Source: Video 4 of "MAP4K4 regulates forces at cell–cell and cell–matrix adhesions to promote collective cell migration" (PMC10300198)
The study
The authors use A431 human squamous epidermoid carcinoma cells, which at low density form clusters of about 6-15 cells that migrate together. They remove, inhibit or overexpress the kinase MAP4K4 and examine cell edges, adhesions to the substrate and to neighbouring cells, the actomyosin cytoskeleton, and forces.

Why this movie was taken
It is the control for a set of movies comparing control A431 cells with A431 cells expressing eGFP-MAP4K4. The cells here are controls without that construct. Single panel, transmitted light (DIC), greyscale, with no fluorescent marker shown. Cells were plated in glass-bottomed culture slides to form clusters and kept at 37°C and 5% CO2. Methods for this assay give a confocal microscope with a 40x oil objective, one image per minute for 2 h; the file has 120 frames. No clock or scale bar is visible in the frames supplied, and the pixel size is not stated.

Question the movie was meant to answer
How do the outer edge of a control cluster and the contacts between cells behave over about 2 h?

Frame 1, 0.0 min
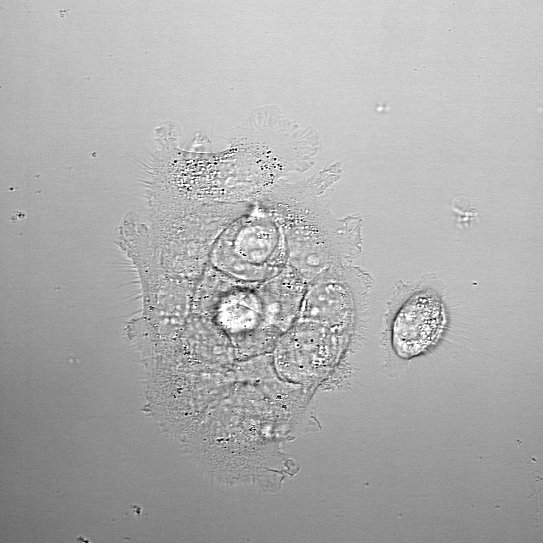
A431 cells are epithelial carcinoma cells that migrate as a group, so each cell in this cluster has to grip both the substrate and its neighbours. In epithelial cells generally, Arp2/3-driven actin polymerisation pushes lamellipodia out from the free edge, integrin adhesions anchor them, and actomyosin pulls the edge back. Cadherin junctions, linked to actin, carry that tension between cells. In other systems MAP4K4 promotes adhesion turnover and edge retraction. This control, without the eGFP-MAP4K4 construct, gives the baseline for how mobile the edge and contacts are.

The cluster is cohesive and already spread, with no single obvious leading edge. Rim cells are thin and flat, and they extend separate ruffled lamellipodia at several points around the perimeter. Between these, fine fibres fringe a smooth, slightly concave flank; they are probably retraction fibres left by a withdrawing edge, though filopodia could look similar in one frame. Interior cells are thicker and meet along sharp, continuous borders with no open gaps. One is rounded and highly refractile, perhaps preparing to divide, sitting on top of its neighbours or enclosed by one. Another shows nested outlines, either a large nucleus or one cell inside another, as occurs in 1.5–2% of cultured A431 cells (PMC5624876). Beside the cluster, a compact lone cell is already polarised: thin lamellipodia face the cluster and radiating fibres mark its far side, so it is probably crawling toward the group and retracting its rear.

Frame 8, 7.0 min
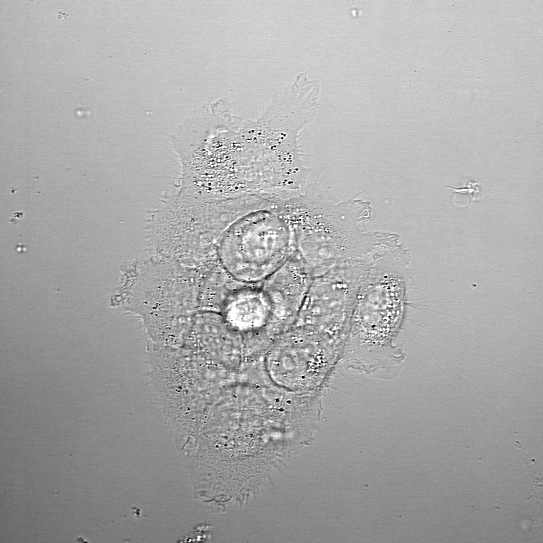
The cluster gains a neighbour, and both sides reach for the contact: ruffles from the rim and the lone cell's own front lamellipodium touch at about 2 min. The lone cell then rounds up at 3–4 min as its body arrives against the rim, and from 5 min it flattens along the border and pushes ruffled lamellipodia from both ends. Fibres remain on its side facing away from the cluster, supporting the reading of rear retraction. Spreading this quickly probably reflects new actin-driven protrusion and integrin adhesion as cortical tension relaxes. DIC cannot show whether cadherin junctions have formed.

Elsewhere, protrusions turn over within minutes. The top cell keeps two lamellipodia: its broad right fan narrows to a tapering projection, leaving fibres where its flank withdrew, while its smaller left one widens by 3–4 min and then shrinks. The left rim draws out a pointed ruffle and the bottom end extends. Interior cells stay joined but change shape: the cell with nested outlines rounds, its inner contour fading, and the refractile cell has not divided.

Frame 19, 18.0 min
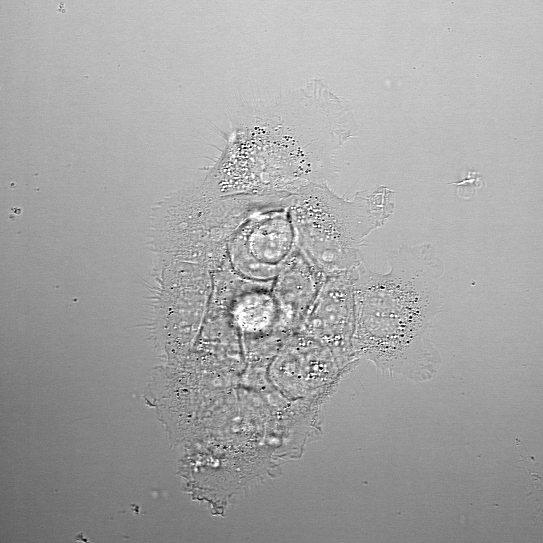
The newly joined cell reverses its polarity. At first it protrudes sideways from both ends, but those lamellipodia collapse to fibres by 13 min; a new one appears on its outer side at 10–11 min, and by 16–18 min this side, recently trailing fibres, is a broad protrusive front. The side against the cluster stays as a straight border, and the granules shift outward. Contact may suppress Rac-driven protrusion at the border and favour it opposite, as N-cadherin contacts do in neural crest cells (PMC2913244). In those cells E-cadherin instead prevents this repolarisation, which tends to break contacts (PMC4552721). Here the contact holds, so the mechanism is open.

The left rim runs a full protrusion cycle. Its ruffle lengthens into a tapered arm by 11–12 min, then is gone by 14 min, leaving a fibre-fringed edge. Such rapid withdrawal suggests adhesion release under actomyosin tension. The top cell swings its lamellipodium toward the right, with fibres along its withdrawing left flank. At the bottom edge, a captured particle clump moves inward, consistent with retrograde actin flow.

Interior contacts remodel without opening: a border left of the refractile, undivided cell becomes long and straight, perhaps under tension. The nested inner contour sharpens again, so its earlier fading was not loss; cell-in-cell remains possible.

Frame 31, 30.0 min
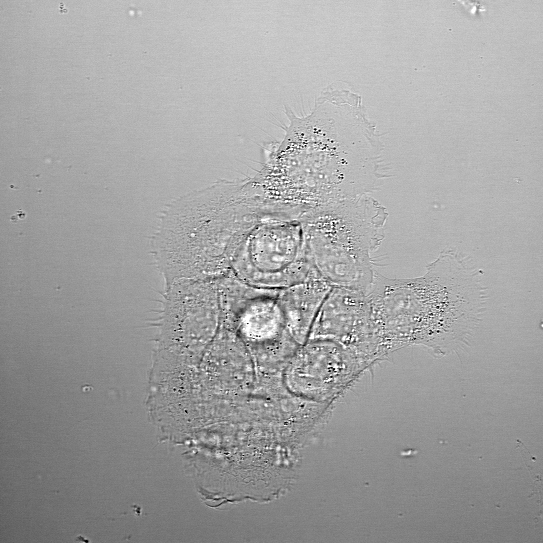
The newly joined cell now pulls outward against its attachment to the cluster. Its front advances away from the group quickly up to about 24 min and then stalls, while the cell narrows into a concave-sided arm and stays joined at its base. This shape suggests front traction and actomyosin tension along the flanks, balanced by a contact that now bears load, although DIC cannot identify cadherins. By 30 min fibres fringe its tip, so part of the front has probably withdrawn.

The top cell's body follows its lamellipodium rightward, leaving fibres behind its left flank. Its neighbour below loses a ruffled arm between 20 and 22 min, grows and withdraws a second by 28 min, then ruffles again: repeated protrusion and adhesion release. The bottom edge does the same in place: drawn back at about 19–20 min, it ruffles out by 26 min, withdraws by 28 min and broadens again by 30 min.

Inside, cells shift without gaps opening. The border right of the refractile, undivided cell becomes long and straight, consistent with rising tension, while the formerly straight left border bends.

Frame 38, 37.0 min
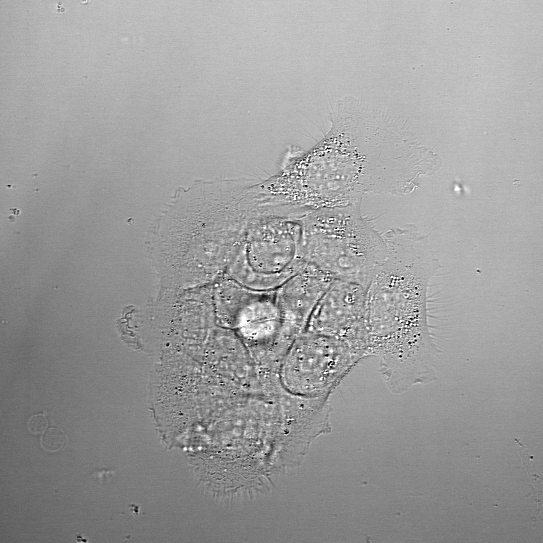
The newly joined cell gives up its outward pull. Its front withdraws toward the cluster, leaving a row of parallel fibres, and the concave arm becomes a short, broad cell still joined at its base. Protrusion has already moved to both flanks: the upper corner ruffles from 30 min and the lower one from 32–33 min. Front adhesions probably released under actomyosin tension while the cell-cell contact held. From 34 min the upper lamellipodium meets and overlaps the ruffled rim of the cell above, closing the notch between them.

Other edges switch too. The top cell pulls back its upper tip into a straight, fibre-fringed flank while its lamellipodium reaches farther right. The bottom edge reaches out until 33–34 min and is back to a fringe by 36 min. At the left rim, a ruffled paddle grows by 34 min where fibres had stood, so a retracted edge can soon protrude again.

Inside, the border left of the refractile cell develops a sharp corner and the right border shortens, with no gaps. A fine line crosses that undivided cell, as it has on and off since the start, perhaps an overlapping cell edge.

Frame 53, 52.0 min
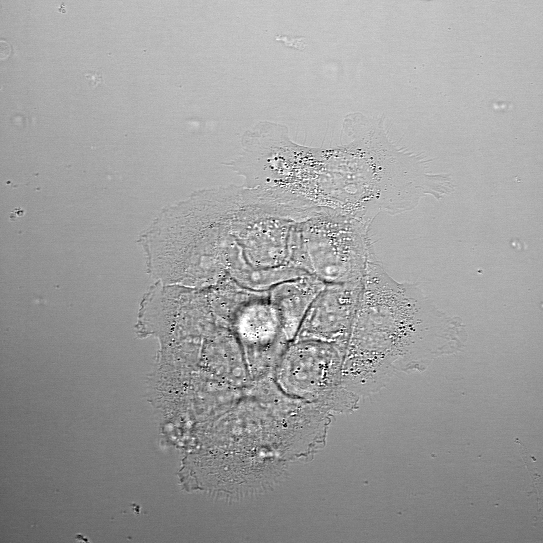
The rim cells keep re-choosing where to protrude while their contacts hold. The newly joined cell first flattens along the cluster; by 43–44 min it and the rim cell above share one tight, fibre-fringed edge. It then spreads outward again into a ruffled, tapering front by 52 min, probably through renewed actin assembly and adhesion. The top cell loses its rightward bias: that lamellipodium shrinks, the body becomes compact, then it protrudes both ways and its straight left flank disappears.

At the left rim, the paddle widens into an arm by 40 min, collapses to fibres by 44 min, and a new lamellipodium forms nearby by 52 min. The bottom edge, quiet since 36 min, pushes out from about 44 min, peaks at 48–49 and drops back by 52 min.

Inside, the border right of the refractile, undivided cell becomes long and straight again, while the left border loses its corner. The nested contour opens upward into a U, and a nucleolus-like spot now shows on each side of it, so it probably separates two cells, each with its own nucleus. The outer one lies as a crescent around the inner, as in cell-in-cell pairs, but simple overlap could look the same. The line crossing the refractile cell fades, perhaps as an overlapping edge withdraws.

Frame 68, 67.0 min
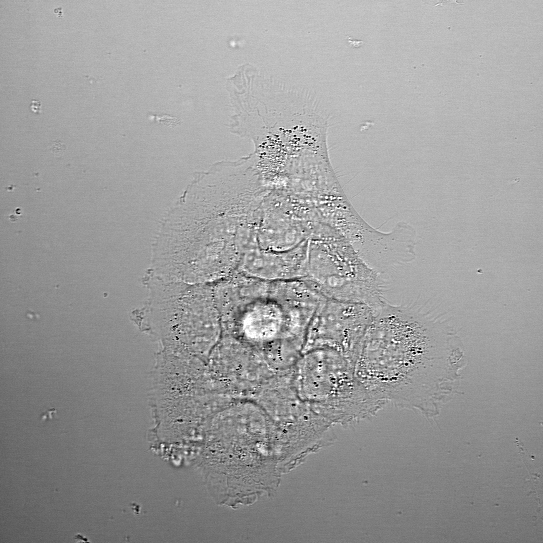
The top cell breaks its two-way tie and turns outward. It withdraws its rightward lamella, leaving fibres, and extends away from the cluster; by 67 min its granules pack toward a narrow, ruffled tip. Its right flank becomes a long, smooth, concave edge by 62 min, probably a contractile actin bundle strung between adhesions at the tip and near the rim. From 64 min a lamellipodium spreads at that lower anchor, while the rim cell to its left protrudes up alongside it.

The newly joined cell swings its front toward its lower corner, leaving fibres on the upper flank. The bottom edge narrows to a tip by 60 min, collapses by 63 min and starts out again. Peaks near 33, 49 and 60 min suggest a repeating cycle, probably protrusion until tension or adhesion release pulls the edge back.

Inside, the curved border above the refractile cell straightens by 62 min, a new sharp border appears to its left as the older diagonal one fades, and the right border shortens. This suggests redistributed tension, or overlapping edges sliding, without gaps. The U-shaped contour now lies between two cells stacked one above the other, each with a nucleolus-like spot, so the once nested pair is coming to lie side by side. The line across the refractile cell is back from 56 min and faint by 67 min: still no division, and still most like an overlapping edge.

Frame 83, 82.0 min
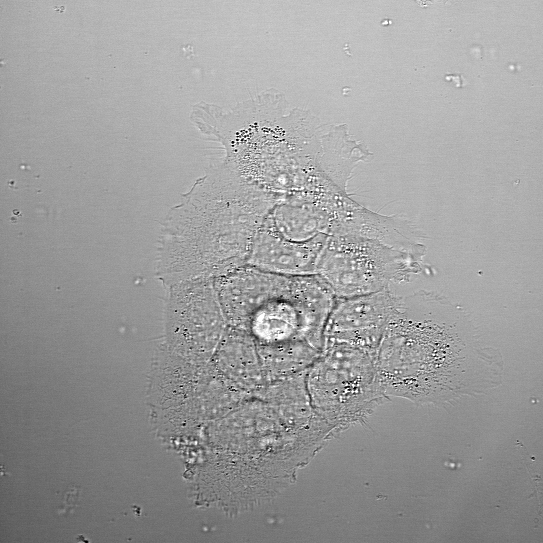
The cluster's right flank goes through withdrawal and recovery, while its junctions hold. Between the top cell and the newly joined cell, the free edge pulls back to a smooth, fibre-fringed line by 72 min, then sends out ruffles by 77 min and advances as a broad front. Actomyosin tension and adhesion release probably dominated first, followed by new actin assembly. The top cell loses ground as well: its tip, far out at 68–70 min, withdraws to a fibre-fringed edge by 72–74 min and then breaks into several small lamellipodia instead of one front. From its concave flank it throws a thin sheet by 74 min; the sheet is folded and refractile at 77 min and reduced by 80 min, as expected of a lamellipodium lifting where adhesion is weak. The newly joined cell narrows into an arm by 72 min, then re-spreads and loses its concave upper flank. The bottom edge completes another cycle, out at about 70 min, back at 74 and out again by 78–79.

Inside, borders sharpen into a three-way junction by 74 min, probably from tension or reduced overlap. The pair that began as nested outlines now lies as two neighbours divided by one curved border. The refractile body clearly sits within a larger polygonal outline, so the borders flanking it probably belong to a flatter cell beneath or around it.

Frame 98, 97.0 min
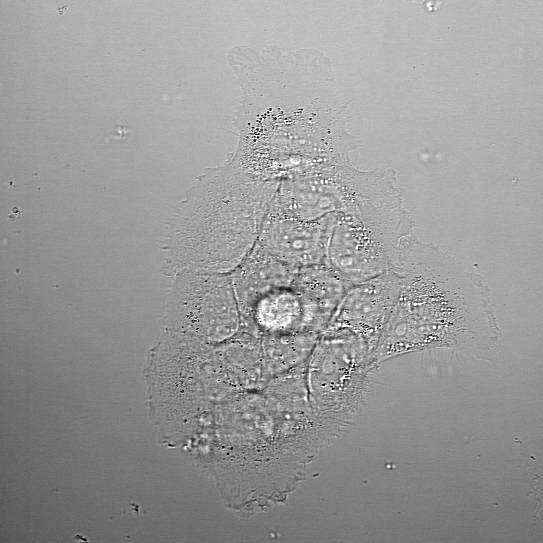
The top cell turns its outward extension into a broad, thin lamella, but in two steps. It pushes out again by 86–88 min, draws back to a wide, fibre-fringed edge by 92 min, then advances as one broad front well ahead of its granules by 97 min, as expected when actin-driven spreading outpaces the thicker cell body. Its side sheet persists to about 93 min and then shrinks, so protrusion concentrates at the front.

The right flank repeats its withdrawal and recovery cycle. Its ruffled front collapses by 87 min and tightens into a straight, fibre-fringed edge by 92 min, then sends out a thin lamellipodium that is broad by 97 min. Contractility probably dominates briefly without disabling renewed actin assembly. The bottom edge keeps cycling, out at 87–88 min, back at 93 and out again by 97 min. The newly joined cell, compact at 90 min, spreads again toward its upper corner, while its lower flank becomes taut and concave.

Inside, a long, curved border sharpens between the top cell's base and the left rim by 90 min, while the one above the refractile body fades. A short line rejoins that border by 92–94 min, much as one did before 67 min, then weakens, consistent with shifting overlap or tension. No gaps open, and the refractile cell remains undivided.

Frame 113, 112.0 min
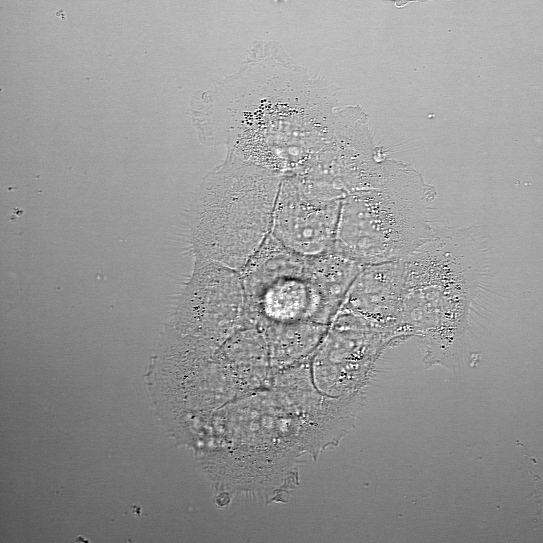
The top cell's front stops gaining ground outward and spreads sideways instead. Its narrow lamella throws a ruffle from its left corner by 104 min, then widens on both flanks by 112 min, while its outermost edge holds nearly the same position. This suggests that actin-driven protrusion has spread around the free edge, without a lasting forward bias. Just below it, the rim cell throws out a large ruffled lobe between 104 and 110 min.

The newly joined cell withdraws. Its front reaches farthest at about 102 min, then pulls back to a blunt edge bearing many parallel fibres, with a small ruffle left at its lower corner. Actomyosin tension and adhesion release probably drive this, while its contact with the cluster holds. Ruffles along the lower right flank and left rim give way largely to fibres. The bottom lamella peaks at about 99 min, is withdrawn by 105 min and then protrudes only weakly.

Inside, the border between two cells below the top cell lengthens and sharpens by 110 min, meeting a transverse border, and a smooth U-shaped outline appears around one of them. Tension or changing overlap could produce this. No gaps open, and the refractile cell remains undivided.

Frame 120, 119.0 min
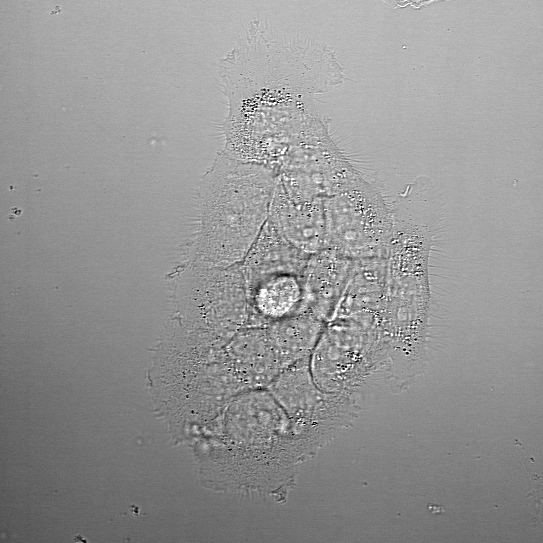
The cluster's right flank contracts almost as one unit. The ruffles below the top cell gather into a pointed projection by 114 min that shrinks by 116 min, and by 117 min this free edge is a smooth, oblique line with long fibres. Actomyosin tension shared between neighbours probably outweighs protrusion here as adhesions release. The newly joined cell keeps withdrawing, flattening along the cluster with its granules lined up behind a fibre-fringed edge, while a thin lamellipodium spreads from its upper corner from about 115 min.

The top cell advances outward again, and its sideways spreading was brief: its flanks narrow to a neck behind a fan-shaped front. A small pointed ruffle appears at the left rim, and the bottom edge protrudes once more at about 114 min before falling back by 118–119 min.

Inside, the borders below the top cell lose some sharpness, while an arched one sharpens above the bottom cell, consistent with redistributed tension or overlap. The refractile cell never divided or changed size, but was carried with the interior by about its own diameter over the movie. Over two hours, this control's edges repeatedly protruded and retracted while its contacts rearranged without visible gaps, and no cell left the cluster.

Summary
A431 cells move as a group by coupling two systems. At free edges, actin polymerisation probably drives lamellipodia while adhesion release and actomyosin pull them back; between cells, junctions hold the group together. DIC shows the shapes, not these molecules. Here rim cells protruded and withdrew largely independently, often within minutes, usually leaving fibres. A lone cell, already facing the cluster, touched it with its lamellipodium at about 2 min, arrived at 4 min, spread along it, and by 14–18 min faced outward. It pulled out into an arm by 24–30 min, withdrew by 37 min, re-spread by 52 min, reached out again to about 102 min and finally flattened against the cluster by 119 min. The top cell switched direction repeatedly, extended outward by 67–70 min, lost that front by 74 min, and advanced again in steps from about 84 min to the end. The bottom edge protruded and withdrew about every 11 min in nearly the same place. The right flank tightened and recovered several times. Interior borders bent, straightened and changed overlap without opening. The cluster lengthened by roughly a fifth toward the top cell, so elongation outweighed net migration.

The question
The movie answers this clearly for cell shape, only partly for mechanism. The outer edge of this control cluster is highly dynamic but local: lamellipodia form, ruffle, collapse to fibres and re-form, as at the left rim between 34 and 52 min, the right flank between 72 and 97 min, and the bottom edge throughout. Contacts are persistent yet plastic: borders differ at 0, 30, 52, 97 and 119 min, with no visible gap; one cell joined, none left, and the newcomer stayed attached while pulling outward at 30 min. DIC cannot reveal adhesions, cadherins, actin or force. One control cluster also cannot show MAP4K4's effect, which needs the eGFP-MAP4K4 movies and replicates.

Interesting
1. The lone cell joined the cluster and reversed polarity within about 16 min of first contact, yet stayed attached. In neural crest cells, N-cadherin contacts turn Rac and protrusion away from the border (PMC2913244), whereas E-cadherin prevents this and keeps cells together (PMC4552721). This cell did both: it turned away and held on. The reversal is clear; its cause is a guess. Rac biosensors with labelled E-cadherin, with and without cadherin blocking, would test it.

2. The bottom edge cycled: between 19 and 105 min it withdrew nine times, 8–14 min apart (mean about 11 min). Myosin II tension drives periodic edge retraction in other cells (PMC6635457), so protrusion may build until tension or adhesion release pulls the edge back. The left rim and right flank showed no such regular period, though the right flank was drawn smooth at about 44, 72, 92 and 117 min, perhaps by shared contractile actin. Confidence is moderate that the bottom edge is rhythmic, since it is one edge of one cluster, and low for the flank. Longer movies with labelled myosin and actin, traction maps and ROCK inhibition would test it.

3. The nested outlines resolved into two cells: the inner contour opened into a U by 44–52 min, each side showed its own nucleolus-like spot, and by 74 min the pair lay as neighbours. Cell-in-cell pairs form in A431 cultures, with the outer nucleus pushed into a crescent, and inner cells can escape, as seen in 4 of 13 MCF7 pairs (PMC5624876). Two cells is fairly secure; enclosure rather than overlap is uncertain. The refractile body stayed round, constant in size and undivided within a polygonal outline, and could be an enclosed, overlying, dying or mitotically stalled cell. Membrane and histone labels, a death marker and z-stacks would distinguish these.

